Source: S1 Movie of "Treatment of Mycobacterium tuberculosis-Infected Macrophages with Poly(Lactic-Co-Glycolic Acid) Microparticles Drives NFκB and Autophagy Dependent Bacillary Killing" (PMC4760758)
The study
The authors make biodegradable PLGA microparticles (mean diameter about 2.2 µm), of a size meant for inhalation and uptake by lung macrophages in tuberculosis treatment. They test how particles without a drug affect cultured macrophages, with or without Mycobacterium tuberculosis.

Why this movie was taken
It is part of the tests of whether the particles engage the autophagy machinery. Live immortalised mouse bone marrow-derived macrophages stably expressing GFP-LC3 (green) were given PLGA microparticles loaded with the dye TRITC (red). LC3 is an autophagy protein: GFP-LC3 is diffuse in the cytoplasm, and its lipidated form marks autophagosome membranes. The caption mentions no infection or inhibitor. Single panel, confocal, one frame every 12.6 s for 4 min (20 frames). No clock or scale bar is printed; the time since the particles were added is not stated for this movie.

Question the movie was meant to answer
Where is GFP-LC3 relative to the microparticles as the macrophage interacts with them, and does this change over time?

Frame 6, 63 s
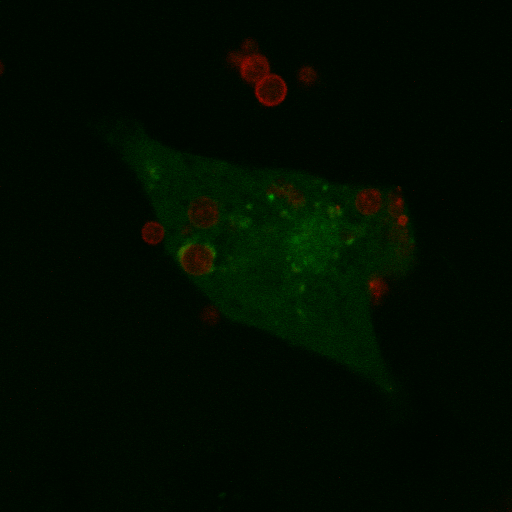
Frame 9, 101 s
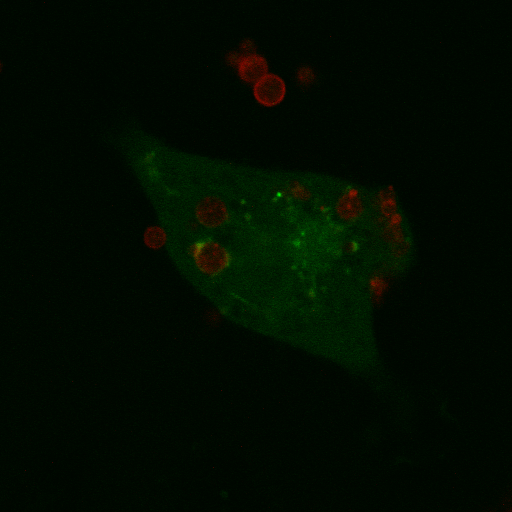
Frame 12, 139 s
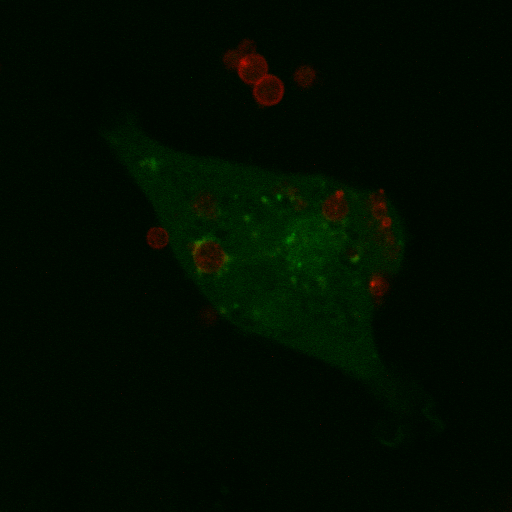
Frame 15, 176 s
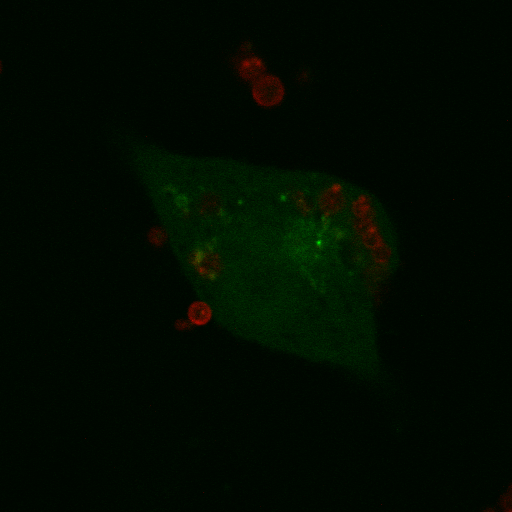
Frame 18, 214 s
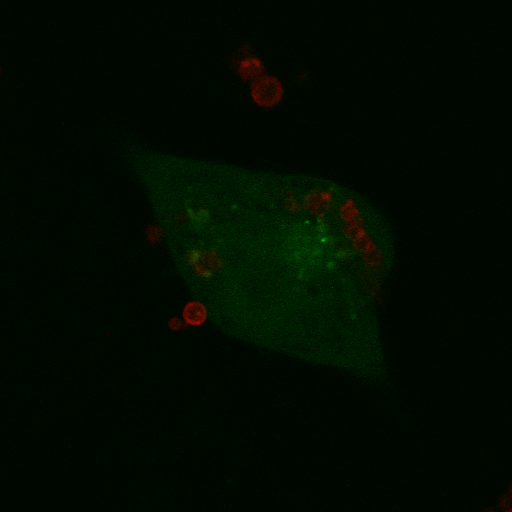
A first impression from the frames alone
Several LC3-negative particles line up in a file parallel to the lobe margin, perhaps held in a membrane cleft. Seen: several small TRITC bodies appear in the lobe from about 50-63 s. By 176 s they form a compact chain of about four that keeps its order to 239 s while the nearby large lobe particle moves away inward. Cytoplasmic GFP lies on the outer side, and the strip along the chain looks darker. None has an LC3 ring. Inference: independent phagosomes would be expected to scatter, so a shared line suggests one elongated multi-particle compartment, a still-open fold where the lobe folded against the body, or a boundary between two cells. A fold or boundary would keep the particles topologically outside and would explain the missing LC3 without invoking selectivity among phagosomes. The notes record the chain but do not explain its geometry.

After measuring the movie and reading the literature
Particles move in a macrophage as one chain
In one macrophage, a chain of about four plastic particles near the cell edge kept its shape while shifting deeper from the edge and gained no green autophagy ring; whether the cell had closed around it could not be determined.

The test that matters most, whether the cell's membrane is closed around the chain, cannot be made from this single-plane movie, and my indirect version of it failed. I had measured how much green cytoplasm separates the dark chain from the outside. It rises with time, but artificial discs, fully enclosed by construction, give the same values at the same depth below the cell edge. The rise shows the chain lying deeper, not a closing cup.

What is seen, in one chain in one cell, is this. About four red particles and a small tip bead form a file near the edge of the rounded lobe from 50 s to the end. It is elongated in all 16 frames. Within each of the two focus settings its three tracked members keep their spacing to a fraction of a pixel, while the chain moves 47 pixels. Before the second focus step the spacing to the large lobe particle varies far more. After it the contrast is weak on one measure, which counts against rigidity as a special property of the chain. Particles also touch in a string outside the cell. An aggregate carried as a unit is thus the simplest account, at about 0.65; adhesion itself is inferred.

Focus changes at frames 4-6 and 14-15 explain at least part of the chain's arrival and its compact look at 176 s, and one ratio of outside beads suggests slower drift between them.

The dark strip does not require a cleft. It is as dark as a single particle and ends where the red ends. Late in the movie green surrounds both ends in this plane, so the chain is probably inside or deeply buried by then. Early on the tip lies at the edge, which fits an open pocket or an enclosed chain near the edge equally well. An opening above or below remains possible. A boundary between two cells is very unlikely because green is continuous.

No chain member measured has an LC3 ring (2 bodies, 5 frames). The cause is untested, and absence is ordinary: the paper finds only a few per cent of particles positive without bafilomycin.

The source paper shows this chain unmarked in Fig 4A and does not discuss it in the passages read. Macrophages are already known to take up three- and four-bead clusters that keep their form (PMC11596049), and open compartments holding agglomerates are known too (PMC3843813). What is left is one PLGA example of low interest.

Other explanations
OPEN FOLD OR CLEFT (early or late), about 0.2. For: in frames 6-14 the tip is at the edge with background green 6 px above it, and faint out-of-focus red runs toward the notch particle. Against: in the late plane no dark corridor leaves either end. The early low barrier does not support it, because enclosed discs at that depth give similar values. Opening in z cannot be tested.

ENCLOSED THROUGHOUT and only moving deeper as the lobe retracts, about 0.35. For: barrier is explained by depth. Uptake IN PROGRESS, about 0.3: rising depth and the burying of the tip fit it, but focus change and slow z drift (UL/LR ratio) may produce both. These two are not separable here and both are compatible with the aggregate reading.

BEADS ABOVE OR BELOW THE CELL, about 0.1. Against: the dip is as deep as for the single large particle.

BOUNDARY BETWEEN TWO CELLS, about 0.03. Against: green is continuous round both ends, and the lobe joins the body without a strip in frames 1-4.

SEPARATE CLOSE-PACKED PHAGOSOMES, about 0.2 (cuts across the above): membranes between touching beads are not resolvable.

LC3 SELECTIVITY: no test possible. LC3-negative particles are the norm in the paper.

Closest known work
PMC11596049 (opened at passages) is nearest: a cluster of three opsonised 2 µm polystyrene beads 'was internalized maintaining their clustered form', and a four-particle cluster likewise. Same: a small bead cluster in a macrophage keeps its shape. Differs: IgG-coated polystyrene; the passages seen report no LC3. Left as new: only the example with PLGA in a GFP-LC3 cell, without an LC3 ring over 4 min.

PMC3843813 (opened at passages): agglomerated hydroxyapatite nanoparticles held in a labyrinth open to the outside. Matches the cleft rival; differs in particle size and shape.

PMC4760758 (source, opened): most particles LC3-negative without bafilomycin.

PMC3901117, PMC3055895 (abstracts only): LC3-associated phagocytosis; only a subset of phagocytosed bacteria carries LC3.

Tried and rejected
Engulfment in progress from the barrier rise: withdrawn as shown, because synthetic enclosed discs reproduce it from depth alone. Barrier trend at sigma 1.5 was weaker (0.80, p=0.01; 0.77, p=0.07), and successive frames are autocorrelated. Empty fold: the dip is not deeper or longer than the particles. In-plane corridor to the notch: not found. First focus proxy used wrong boxes, replaced in a check. Whole-chain centroids jump at the focus step, replaced by tracking. The needed tests of closure (z-stack, membrane dye, impermeant stain, EM) cannot be run. Seven literature searches (31-32 are eight; none gave LC3 on a PLGA chain).

